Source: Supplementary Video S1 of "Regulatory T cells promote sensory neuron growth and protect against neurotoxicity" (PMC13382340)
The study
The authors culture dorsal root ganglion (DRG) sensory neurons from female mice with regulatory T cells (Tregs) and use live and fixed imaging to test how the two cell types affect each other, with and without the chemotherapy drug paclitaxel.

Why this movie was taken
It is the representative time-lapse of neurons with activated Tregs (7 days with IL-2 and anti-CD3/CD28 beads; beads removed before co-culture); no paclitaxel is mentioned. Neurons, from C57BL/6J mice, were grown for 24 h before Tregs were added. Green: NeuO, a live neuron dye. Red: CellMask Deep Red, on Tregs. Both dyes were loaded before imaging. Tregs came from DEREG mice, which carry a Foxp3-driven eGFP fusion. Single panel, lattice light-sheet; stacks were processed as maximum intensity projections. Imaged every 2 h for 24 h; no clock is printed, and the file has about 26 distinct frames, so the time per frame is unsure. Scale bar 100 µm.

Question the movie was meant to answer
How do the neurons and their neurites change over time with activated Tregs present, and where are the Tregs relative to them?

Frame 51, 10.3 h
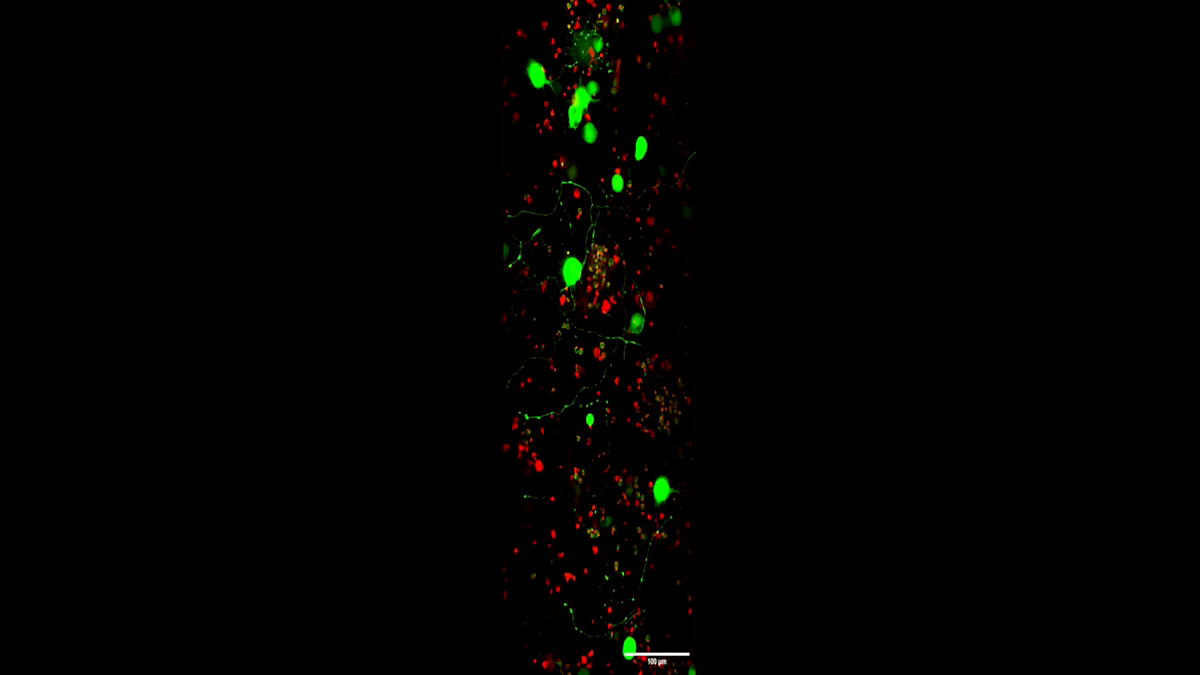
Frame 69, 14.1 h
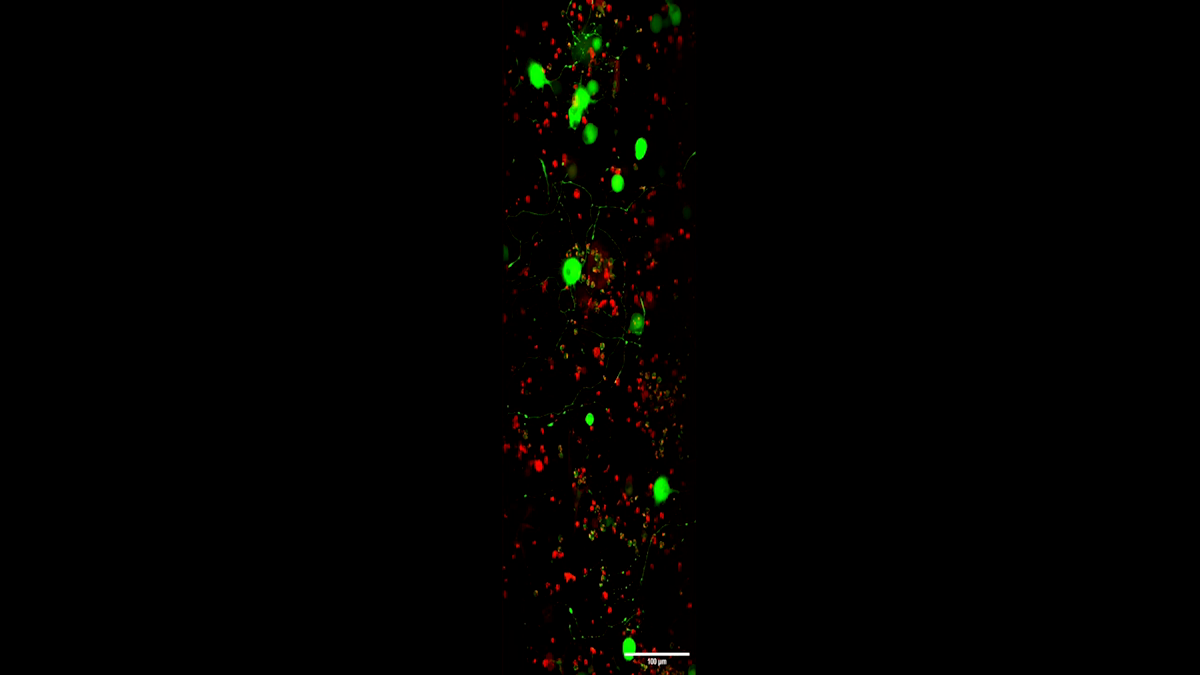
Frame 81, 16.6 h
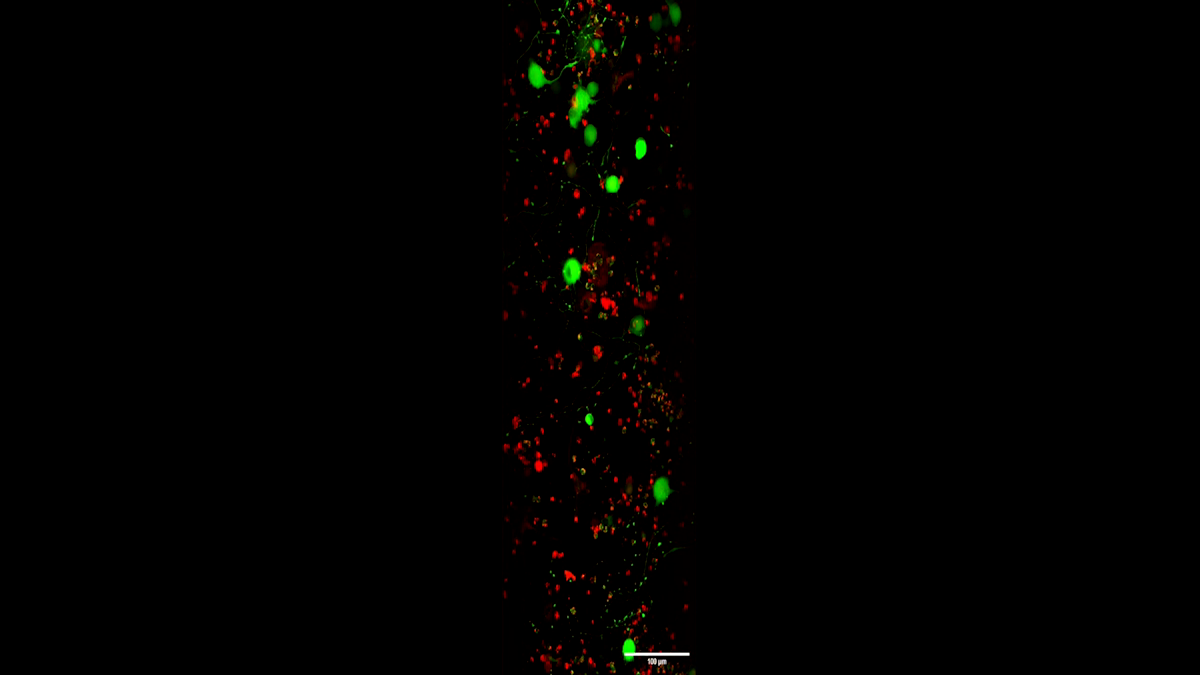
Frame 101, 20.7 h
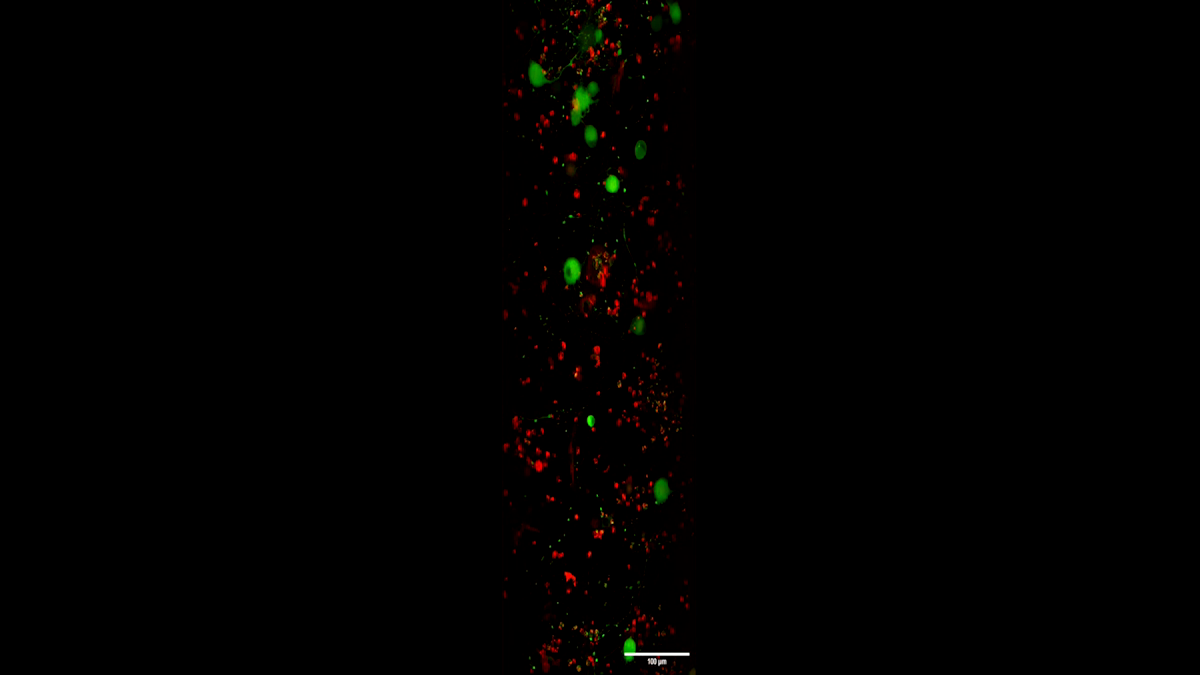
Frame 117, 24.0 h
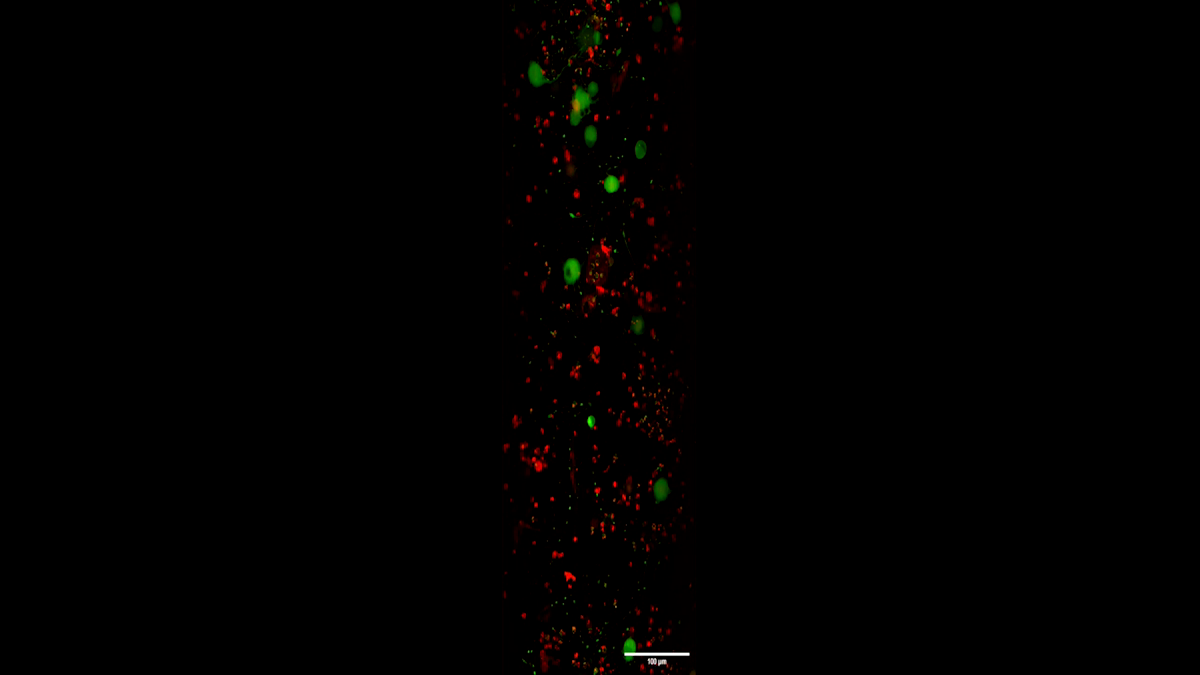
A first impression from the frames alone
A Treg-flanked smooth neuron changes outline, shifts position and gains nearby processes late, as the main arbor collapses. Seen: CellMask-bright bodies build up at this soma from about 6 h and flank it at 14.9-18.4 h. Its outline then turns from smooth oval to angular. The soma shifts by less than half its diameter, while the round soma near the clump barely moves. Branched and beaded NeuO processes appear beside it at 16.6-18.4 h, and an arc caps it at 19.0-20.5 h, thinning by 20.7 h. The notes call this neuron neurite-free. Inference: it could be a late starter sprouting, be pushed or pulled by attached Tregs, or be wrapped by remnants of another neuron's neurites. This is one of few places where lasting Treg proximity coincides with new NeuO structure.

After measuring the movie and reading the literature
One neuron shifts and widens near parked T cells
One of nine tracked sensory neurons slid about 8 micrometres sideways and widened between 12 and 16 hours, coming up against what looks like a T cell that had been parked there for hours, while the simultaneous 'collapse' of a neighbour's nerve fibres is largely dye fading.

Two tests this claim needs cannot be run here: z-stacks to show which soma the processes leave, and Treg-free wells. A third, whether Treg contact predicts soma shift, could be run inside this movie and gave no support: rho 0.23 over nine somas (p 0.55), -0.01 over 78 windows of the other eight.

What is seen is one event, in 1 of 9 tracked somas. The movie holds 12 images at 2 h steps, each repeated ten times, and is squeezed horizontally compared with Fig. 2, so this 'oval' neuron is really round, about 20 um across. Between 12 and 16 h it moves about 8 um left, against at most 2.5 um for the others measured then and at most 3.8 um for them in any 4 h window. Fig. 2, rendered separately, shows the same move. It also becomes wider than tall. Growth in area is not secure: another soma grew slightly too, and the gain vanishes at the highest fixed threshold.

Three parts need correcting. The arbor 'collapse' is largely fading: Methods report dye loss beyond 16 h, visible in this video, and the brighter 16 h panel still shows the arbor. Processes beside this soma are not new: a mid-field branch ran up its left side at 2-8 h, and an arc segment was there at 12 h. Only the 18 h arc clearly exceeds random rings (67 against 31 px), and it barely exceeds this soma's own 10 h density. Left-side flanking came mainly from the soma moving up to a red body already at that spot.

For the late-starter idea, Fig. 2 shows short spikes under the soma at 16 h, one faint at 12 h and none visible at 8 h, with display gain a caveat.

My reading is late spreading or slight movement of a loosely attached neuron among incoming neurites; a passive pull or roll is the main rival. A Treg-caused change is not excluded, since this soma has the most contact, but eight of ten high-contact windows show no shift over 4 um. The paper pictures this soma, and finds no Treg effect on soma shape or number of neurites. DRG neurons migrating in other cultures is known. What is new is one measured shift, its cause untested.

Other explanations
1. Passive pull by an attached neurite, or rolling/loosening of a weakly attached soma (about 28%). For: it moves toward the side where a neurite arrives by 16 h; a dim lobe leads on the left at 14 h. A rolling non-spherical soma could also change outline. Against: it stays wide to 22 h. Not separable from active spreading.
2. Tregs push, pull or induce it (about 10%). For: highest contact of nine (0.100 of the perimeter band against 0-0.048), and the only shifts above 4 um in any 4 h window are its own, at high contact. Against: no graded relation (nine somas rho 0.23, p 0.55; without it rho -0.10; 78 windows of the other somas rho -0.01, p 0.91); 8 of 10 high-contact windows had no shift over 4 um; flanking red bodies stay put while the soma moves.
3. Drift, registration or splice artefact (under 3%). Against: neighbours move 2.5 um or less, and the separately rendered panels show the move.
4. Dying or swelling neuron (about 5%). For: outline change late. Against: its NeuO outlasts the oval neighbour's, which drops from 255 to about 100 between 16 and 18 h.
Side point: red inside this soma rises 2 to about 50, but also in a soma with little measured contact, so overlap, bleed-through or general dye uptake is enough.

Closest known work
PMC13382340 (source, opened): nearest; same field and same soma pictured, Tregs near neurites, no population effect on soma shape or number of neurites; it does not measure soma displacement. PMC3544851 (opened, passages only): DRG neurons migrate out of explants, more so with muscle cells; same in that DRG somata move and partner cells matter, differs in tissue, partner, and no single-cell tracking in the passages read. PMC11790904 and PMC7490296 (not opened, search abstracts): soma translocation follows leading-process extension in migrating neurons. Eight searches of titles and abstracts found no DRG soma shift on Treg contact. What is left as new: one measured 8 um shift in one soma, cause untested.

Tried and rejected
Field drift. Shrinkage from fading (relative and fixed thresholds). A general late rise of neurites: total neurite pixels fall from 4617 to 849. Treg towing. Treg contact predicting shift across somas and windows: no relation. Red in the soma as specific dye transfer: not specific. My own first claim that only this soma grew in area: wrong, another grew by 1-6%.

